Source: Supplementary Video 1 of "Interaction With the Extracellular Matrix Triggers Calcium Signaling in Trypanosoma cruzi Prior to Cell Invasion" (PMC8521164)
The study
The authors incubate tissue culture-derived trypomastigotes (Y strain, the infective form, released from LLC-MK2 cells) with a commercial extracellular matrix preparation (ECM, Geltrex) and ask what happens to free calcium inside the parasites. Calcium levels themselves are measured in a fluorescence spectrophotometer, not from this movie.

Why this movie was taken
It belongs to the fluorescence microscopy check of dye loading that accompanied the experiments. Live trypomastigotes loaded with Fluo-4-AM (green, brighter when calcium rises; brightness also depends on how much dye a cell holds and on focus) are incubated with ECM. One panel, one green channel; no untreated control is shown and the time of ECM addition is not marked. The legend gives 50 frames of 0.5 s, but this file has 30, so exact timing is unsure. Scale bar 100 µm according to the legend.

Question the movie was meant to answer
Do the parasites carry the dye, how is the green signal distributed among and within them, and does their signal, shape or position change while they are with ECM?

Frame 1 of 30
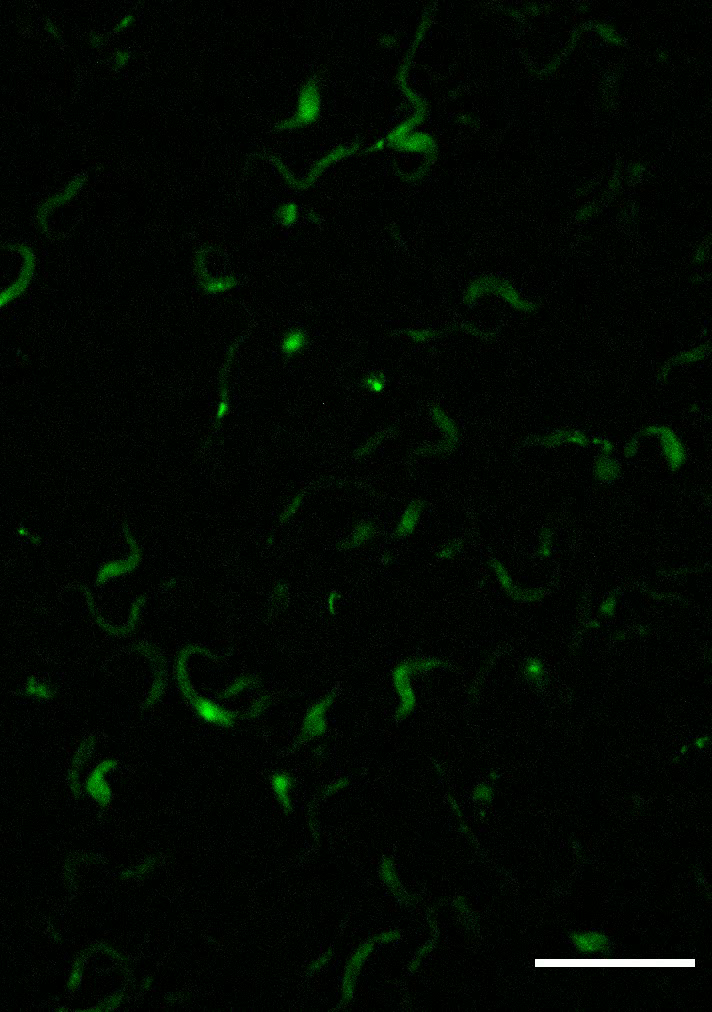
Trypomastigotes are the infective, non-dividing form of *T. cruzi*: slender cells kept in shape by microtubules under the membrane and driven by a flagellum attached along the body, which ends in a free tip. Before entering a host cell they must cross extracellular matrix, and their surface glycoproteins bind its laminin and fibronectin. In other work, contact with host cells raises parasite calcium, which can come from outside or from acidocalcisomes, the ER and the mitochondrion. Here the parasites are with ECM, and the question is whether they hold Fluo-4 and whether its signal changes.

Many parasites have taken up the AM ester and cleaved it, which suggests working esterases and membranes that retain the dye. Their bodies bend into C and S shapes typical of flexible trypomastigotes, and the dye fills much of the body, fading into thin ends that are probably flagellar. A few carry a brighter patch, perhaps a thicker cell region, dye trapped in organelles or locally higher calcium. Compact bright bodies may be rounded or damaged parasites, or cells seen end-on. Brightness differs widely between neighbours, but loading and focus could explain this, so one frame cannot rank their calcium or show swimming.

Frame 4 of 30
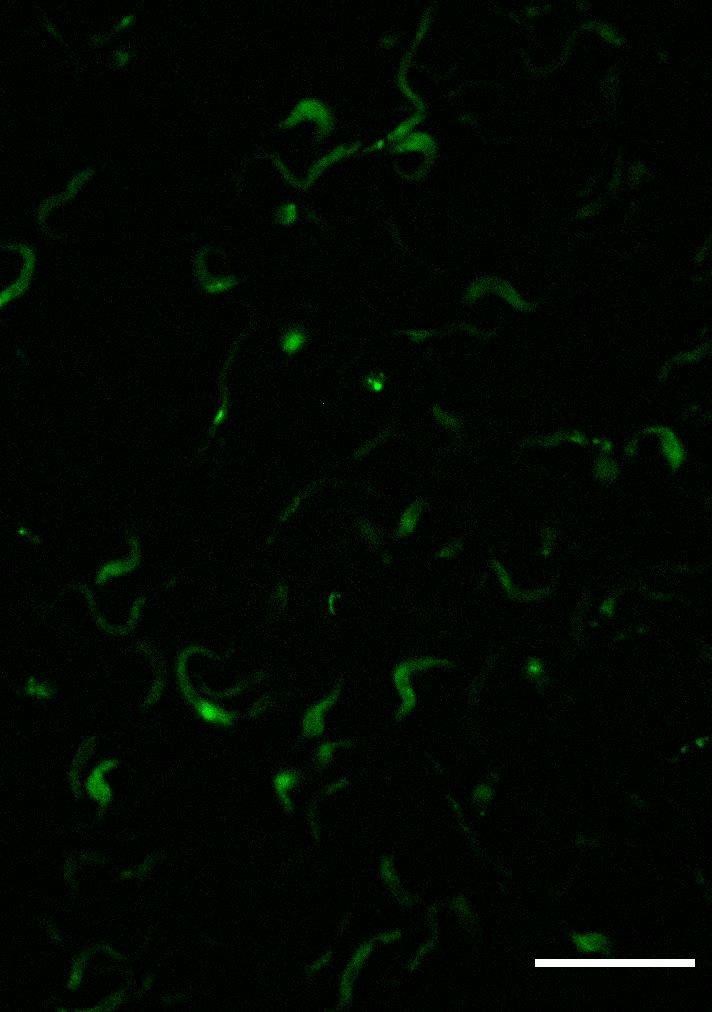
A few trypomastigotes are actively bending while staying in place, so their flagellar motors still have ATP and the dye has not stopped them. The bright cell beside the upper tangle of parasites curls over step by step from upright into an arch. A dimmer cell near the middle of the field reverses its curve, then shows only a short segment, probably because the rest tilted out of focus. Dynein in the axoneme bends the flagellum, and because it is attached along the body, the flexible microtubule-supported cell bends with it. Below the left-hand neighbour of the bent cell in the lower middle, a small bright piece appears within one frame and stays, either a short parasite or a stretch of a cell mostly hidden above or below the focal plane. Without net travel, most of these cells are probably held by matrix or glass, though the interval is short; a thin cell starts to slide slightly along its own length, carrying its bright patch.

Most neighbours keep their shape and position, and the compact bodies hardly move, which fits rounded or damaged cells but does not prove it. Fluo-4 shows no shared rise, and the bright patches persist, arguing against brief calcium spikes there, while dye-rich organelles or a sustained calcium difference remain possible.

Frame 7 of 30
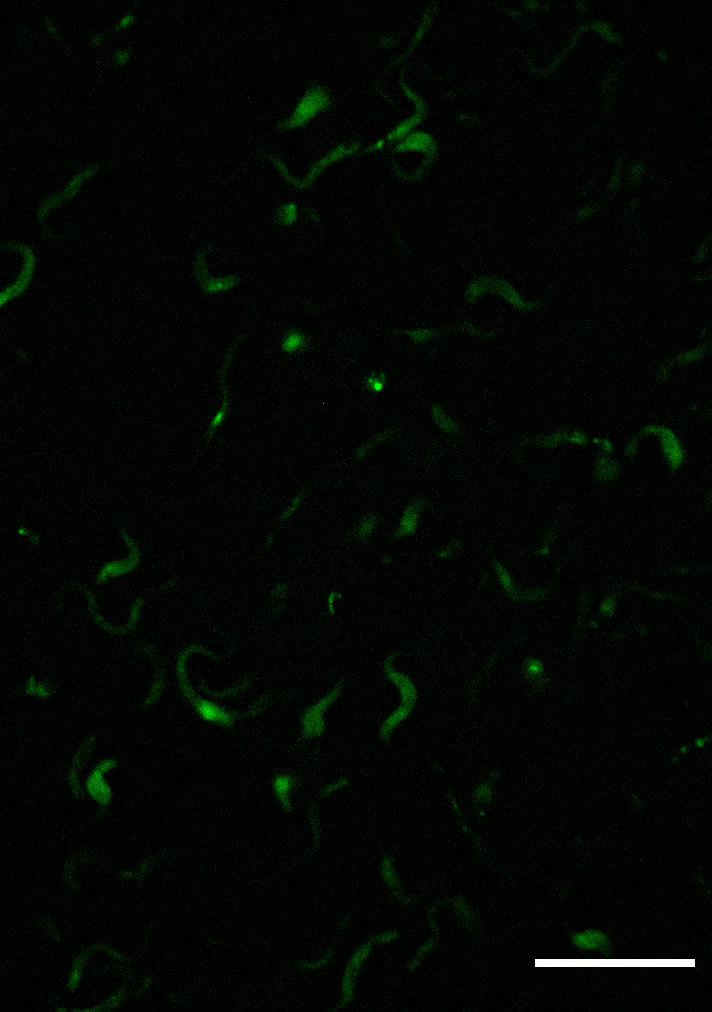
The motile trypomastigotes keep bending on the spot, each at its own pace, so flagellar beating continues without clear travel. The cell in the lower middle unfolds gradually: its sharply bent arm swings back until the body forms a smooth S, as expected when a bend in the attached flagellum moves or relaxes and the flexible cell body follows. The arched cell beside the upper tangle changes late and abruptly into a short club, either by straightening or by rolling one limb out of focus. The dim cell near the middle briefly shows a longer curved body and then shortens again, which supports the earlier tilting explanation.

The small bright piece between the S-shaped cell's left-hand neighbour and the compact cell beneath fades from view within two frames. It goes about as quickly as it came while both neighbours stay lit, so it more likely left the focal plane than lost calcium, and it may be a bend of a mostly hidden cell and not a separate parasite. The long strand entering the upper tangle separates into two offset pieces, so it is probably two overlapping parasites. Fluo-4 still shows no shared rise, and the bright patches persist through these movements.

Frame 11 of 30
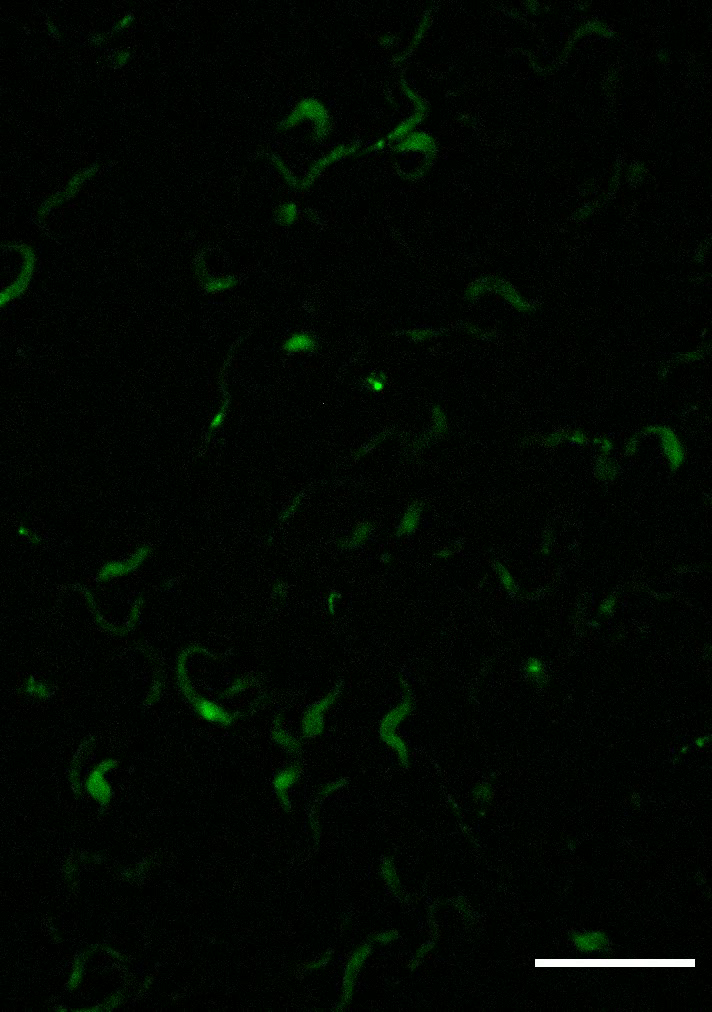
At least one compact bright body is a whole, living trypomastigote, which strengthens the earlier end-on explanation over rounding or damage for that cell. Below the S-shaped cell's left-hand neighbour, a curved body appears from the compact one within a single frame, at first touching the neighbour and looking continuous with it. It then forms a hook and an S that stand clear of the neighbour, and partly fades again, so two cells had only overlapped. Its bend lies where the small bright piece had been, which was probably a glimpse of the same cell. Unfolding this fast fits a flagellum swinging the body into the focal plane; remodelling of the subpellicular microtubules would probably be slower. The upper compact body also lengthens slightly, but the granular one stays unchanged.

The S-shaped cell swings its lower end across and gains a new bend while shifting slightly along its length, perhaps by a short slide or by tilting. The club beside the upper tangle first stands upright and then arches again, so its shape change was reversible bending, not lasting rounding.

Fluo-4 shows no shared rise. The bright patch in the large C-shaped cell persists, while changes in moving cells follow their orientation and cannot be read as calcium changes.

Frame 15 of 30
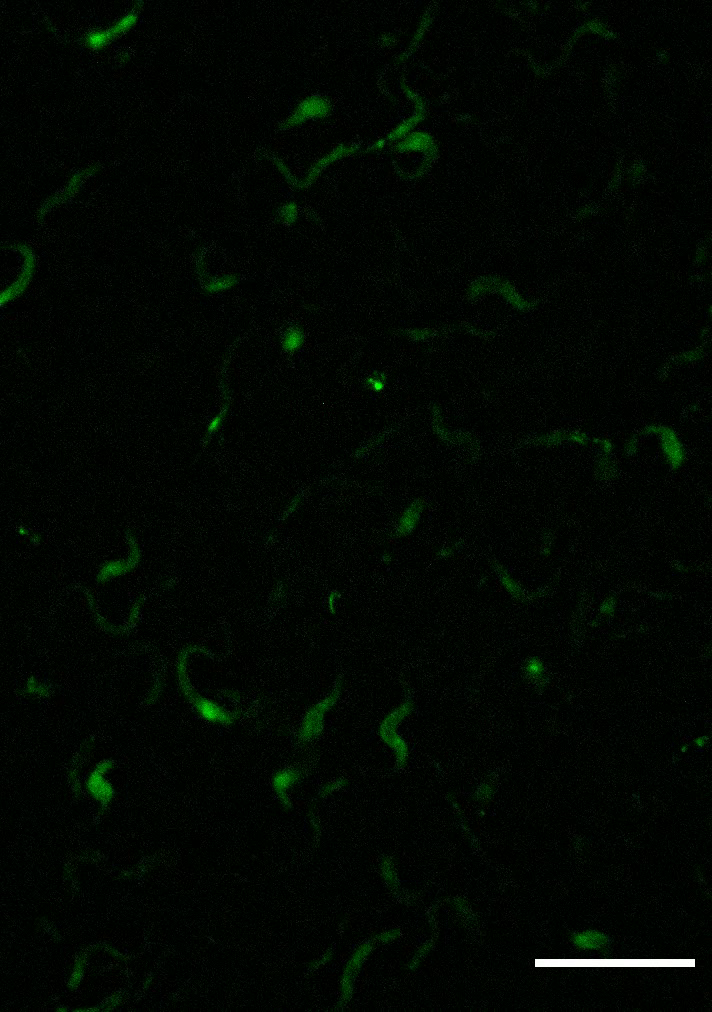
One trypomastigote near the upper left edge brightens abruptly in place, the strongest candidate for a calcium rise so far. Its two dim ends were already visible; within about one frame its Fluo-4 signal climbs about fivefold, the stretch between them fills in, and the level then holds. The ends keep their positions and the body its width, which argues against swimming in or simple sharpening of focus. A calcium influx or release would do this, and so would sudden membrane damage letting calcium in. The end that was dimmer gains more, and a faint piece just below dims at the same time, so tilting into the focal plane is not excluded.

Elsewhere flagellar beating bends individual cells without synchrony. The arched cell beside the upper tangle draws in its outer limb and becomes a tapered club again. The dim cell near the middle swings its lower body to the opposite side, and the parasite above the U-shaped cell hooks one end upward, relaxes and hooks it again. The compact cell left of the granular body turns from lying across to nearly upright without leaving its place, as expected for a tilted cell pivoting around a held point. A short parasite below the middle turns and disappears, probably by leaving focus.

Neighbours show no matching rise, and the patches in the C-shaped and thin cells persist, so any calcium event belongs to one cell, not the population.

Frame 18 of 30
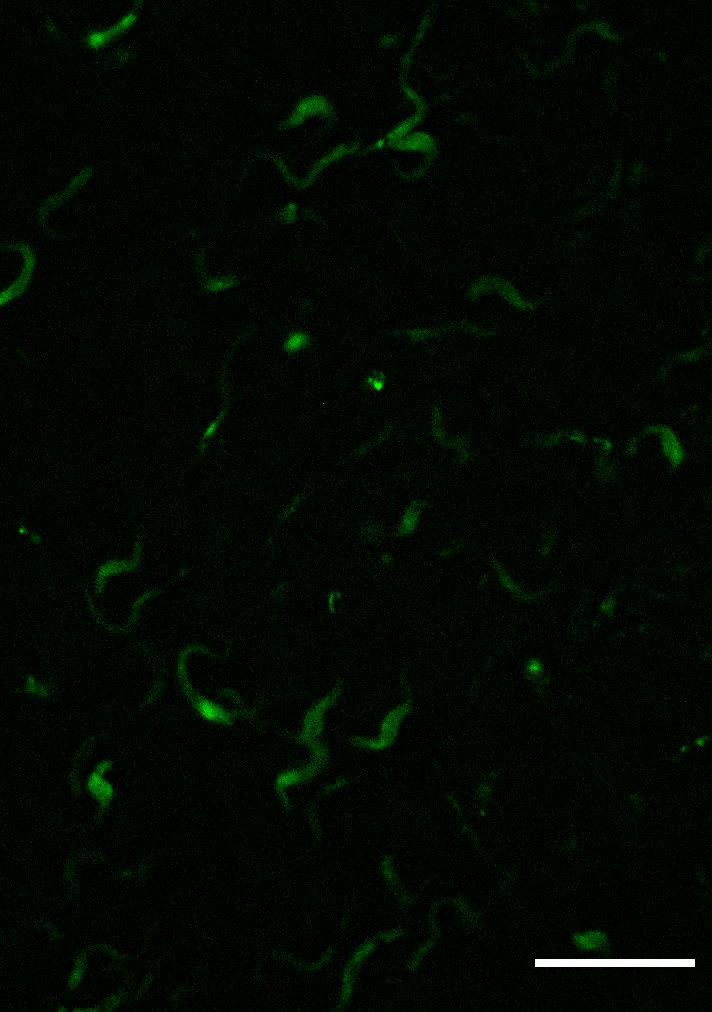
Flagellar bending continues cell by cell, and the S-shaped trypomastigote makes the fastest move: it holds its curve at first, then abruptly swings its lower end out to the left while its upper part stays put, probably pivoting where it is held.

Beside it, the compact cell that had unfolded earlier throws out its body again, late in the interval, and once more seems to join the left-hand neighbour. Because it had already shown itself as a separate hook, this is a second overlap of two parasites and not one very long cell. Its repeated hiding shows how much of a living cell can go unseen.

The club beside the upper tangle arches again, deepens into a hook and partly reopens, a third reversible cycle. The dim middle cell shortens, arches and regains its earlier angled outline, while the parasite above the U-shaped cell sharpens its bend. The thin cell keeps sliding along its own length, and its bright patch goes with it.

Fluo-4 still shows no shared rise. The parasite near the upper left edge stays bright, only slightly below its peak and unchanged in outline, so its brightening was a step and not a flicker. The C-shaped cell's patch persists, and the newly visible body is better explained by focus than by calcium.

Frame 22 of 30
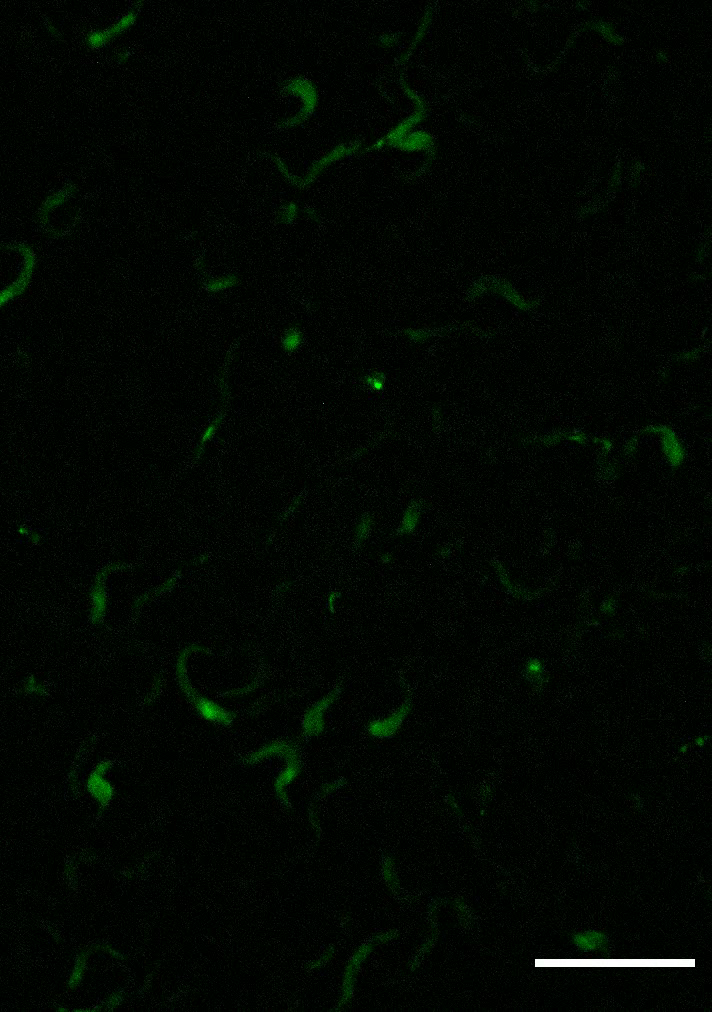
Beating flagella keep swinging parasite bodies through the focal plane, and the overlap beside the S-shaped trypomastigote resolves again. Its linking body vanishes, returns, then parts from the left-hand neighbour and hooks sideways while still joined to the bright patch below, confirming two overlapping parasites.

The S-shaped cell draws in the arm it had thrown out, becoming a club within two frames and staying so; the arm probably tilted out of focus. The arched cell beside the upper tangle hooks, shortens abruptly, then opens into a C facing the other way. At left, the parasite above the U-shaped cell pivots its thick end down until the body stands nearly upright, while the U-shaped cell stretches one arm outward as its other limb fades from focus. Higher at the left side, another parasite curls gradually into a nearly closed C. The faint strand in the mouth of the large C-shaped cell lengthens from a short hook; it could be a neighbour or a flagellar end. At the right edge a bright piece shows for three frames and is gone, so not every cell is held in view.

The parasite near the upper left edge dims steadily without changing outline, faster than still neighbours fade, as a calcium signal being cleared would; slow loss of focus or dye could do the same. Fluo-4 shows no shared rise, and the C-shaped cell's patch persists.

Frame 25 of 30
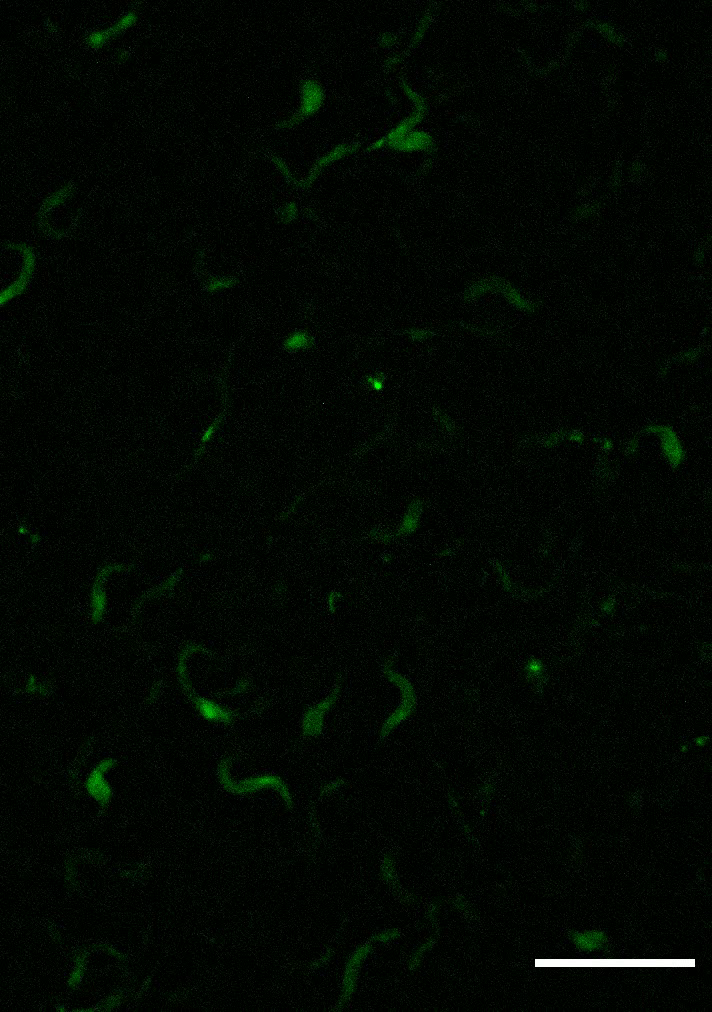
Flagellar bending keeps reshaping held cells, and the parasite that had overlapped the S-shaped cell's left-hand neighbour now lies clear of it. Over successive frames the tip of its free arm turns up and the whole body swings sideways and spreads into a wide wave, while that neighbour barely changes. The bright patch below belonged to the moving cell: as the body flattens into view, it stretches into a long bright midsection without clearly dimming. A thick part of the body lying in focus explains that better than a small calcium hotspot.

The S-shaped cell, lately a club, swings its thick end outward and then downward until a full curved body shows, supporting tilting as the cause of the club. The cell beside the upper tangle goes from C to club again, and the compact cell left of the granular body pivots back from upright to lying across. The strand in the large C-shaped cell's mouth shortens while that cell keeps its shape, favouring a separate parasite.

The parasite near the upper left edge is at about half its peak signal. The C-shaped cell's patch persists, and Fluo-4 shows no shared rise.

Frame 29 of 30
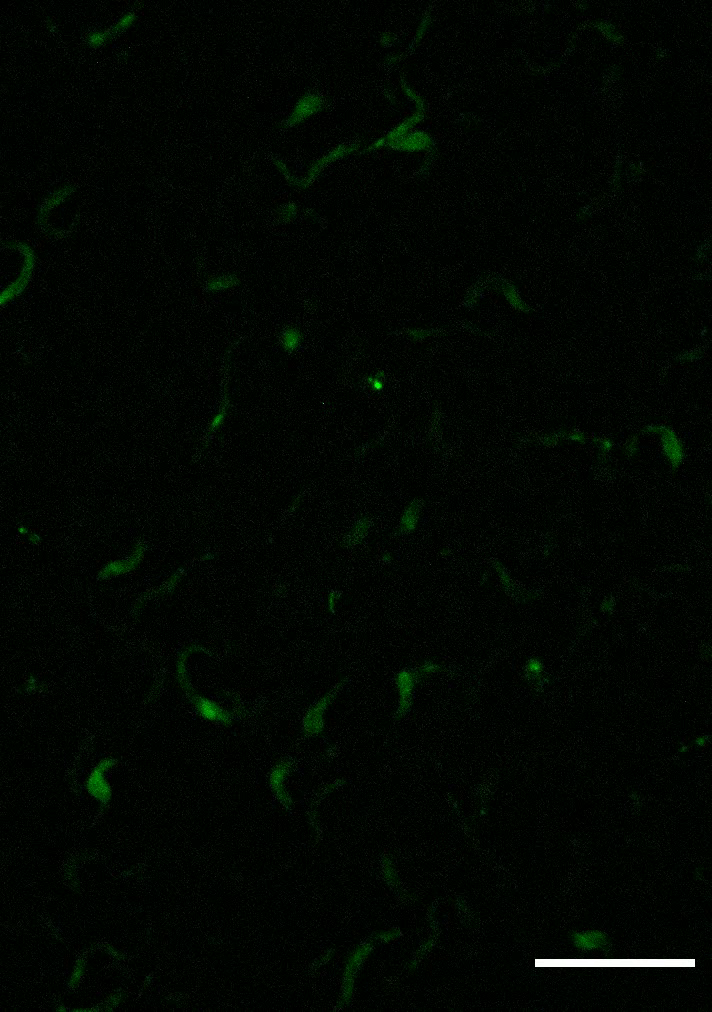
Held parasites keep bending in and out of focus, and the parasite freed from the overlap now folds up: its free arm curls over, then fades until only a short crescent remains, while the left-hand neighbour barely changes. This reverses its earlier spreading and fits flagellar bending, not lasting rounding. The S-shaped cell shortens abruptly to a club, then shows a thin end folded sharply sideways, again as if part of it had tilted out of view.

The parasite above the U-shaped cell swings its thick end back up and outward and again lies obliquely, close to the pose it held before it stood upright. The dim middle cell's arm separates into its own piece, either because the arch between them left focus or because a second parasite lies there.

The thin cell's bright patch, which had drifted one way along the cell for most of the movie, moves back toward its starting point within about three frames, and the faint ends shift with it. The whole cell probably slid back, so a moving calcium signal is not required. The parasite near the upper left edge keeps dimming toward its earlier level. The C-shaped cell's patch persists as the strand beside it fades, supporting their separation. Fluo-4 shows no shared rise.

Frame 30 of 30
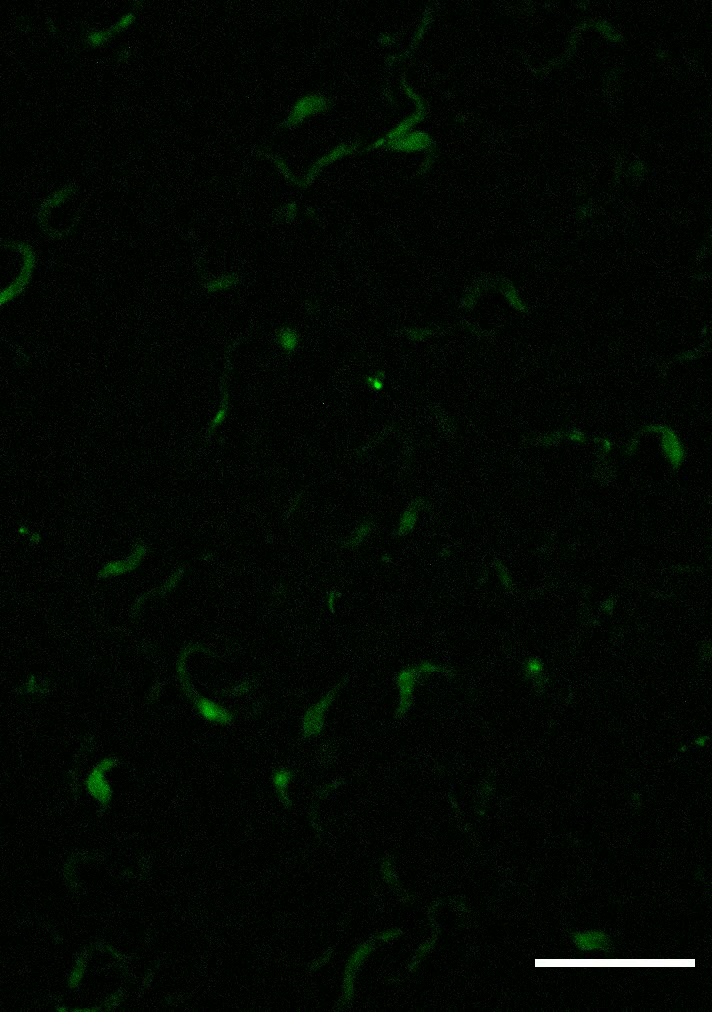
Flagellar bending continues to the last frame, so the moving parasites remain alive and flexible with dye on board. The S-shaped trypomastigote shows more of its sideways-folded thin end, and the parasite freed from the overlap goes from crescent to compact head with a short tail, probably by tilting nearly end-on. The strand in the large C-shaped cell's mouth returns while that cell and its patch stay unchanged, again favouring a separate parasite. Near the upper right edge, a body now appears continuous where its middle had been almost hidden.

Over the whole movie, the cells hold Fluo-4 unevenly and bend individually, mostly in place, without a shared rise. One cell, near the upper left edge, brightened about fivefold in place and has since lost most of that gain, so a single-cell calcium transient is possible. Without a pre-ECM baseline, an already elevated or slowly changing calcium level remains possible, so the spectrophotometer must answer that. Taken at 100 µm, the bar would make some cells about 70 µm long, against roughly 20 µm known for trypomastigotes, so absolute sizes are doubtful.

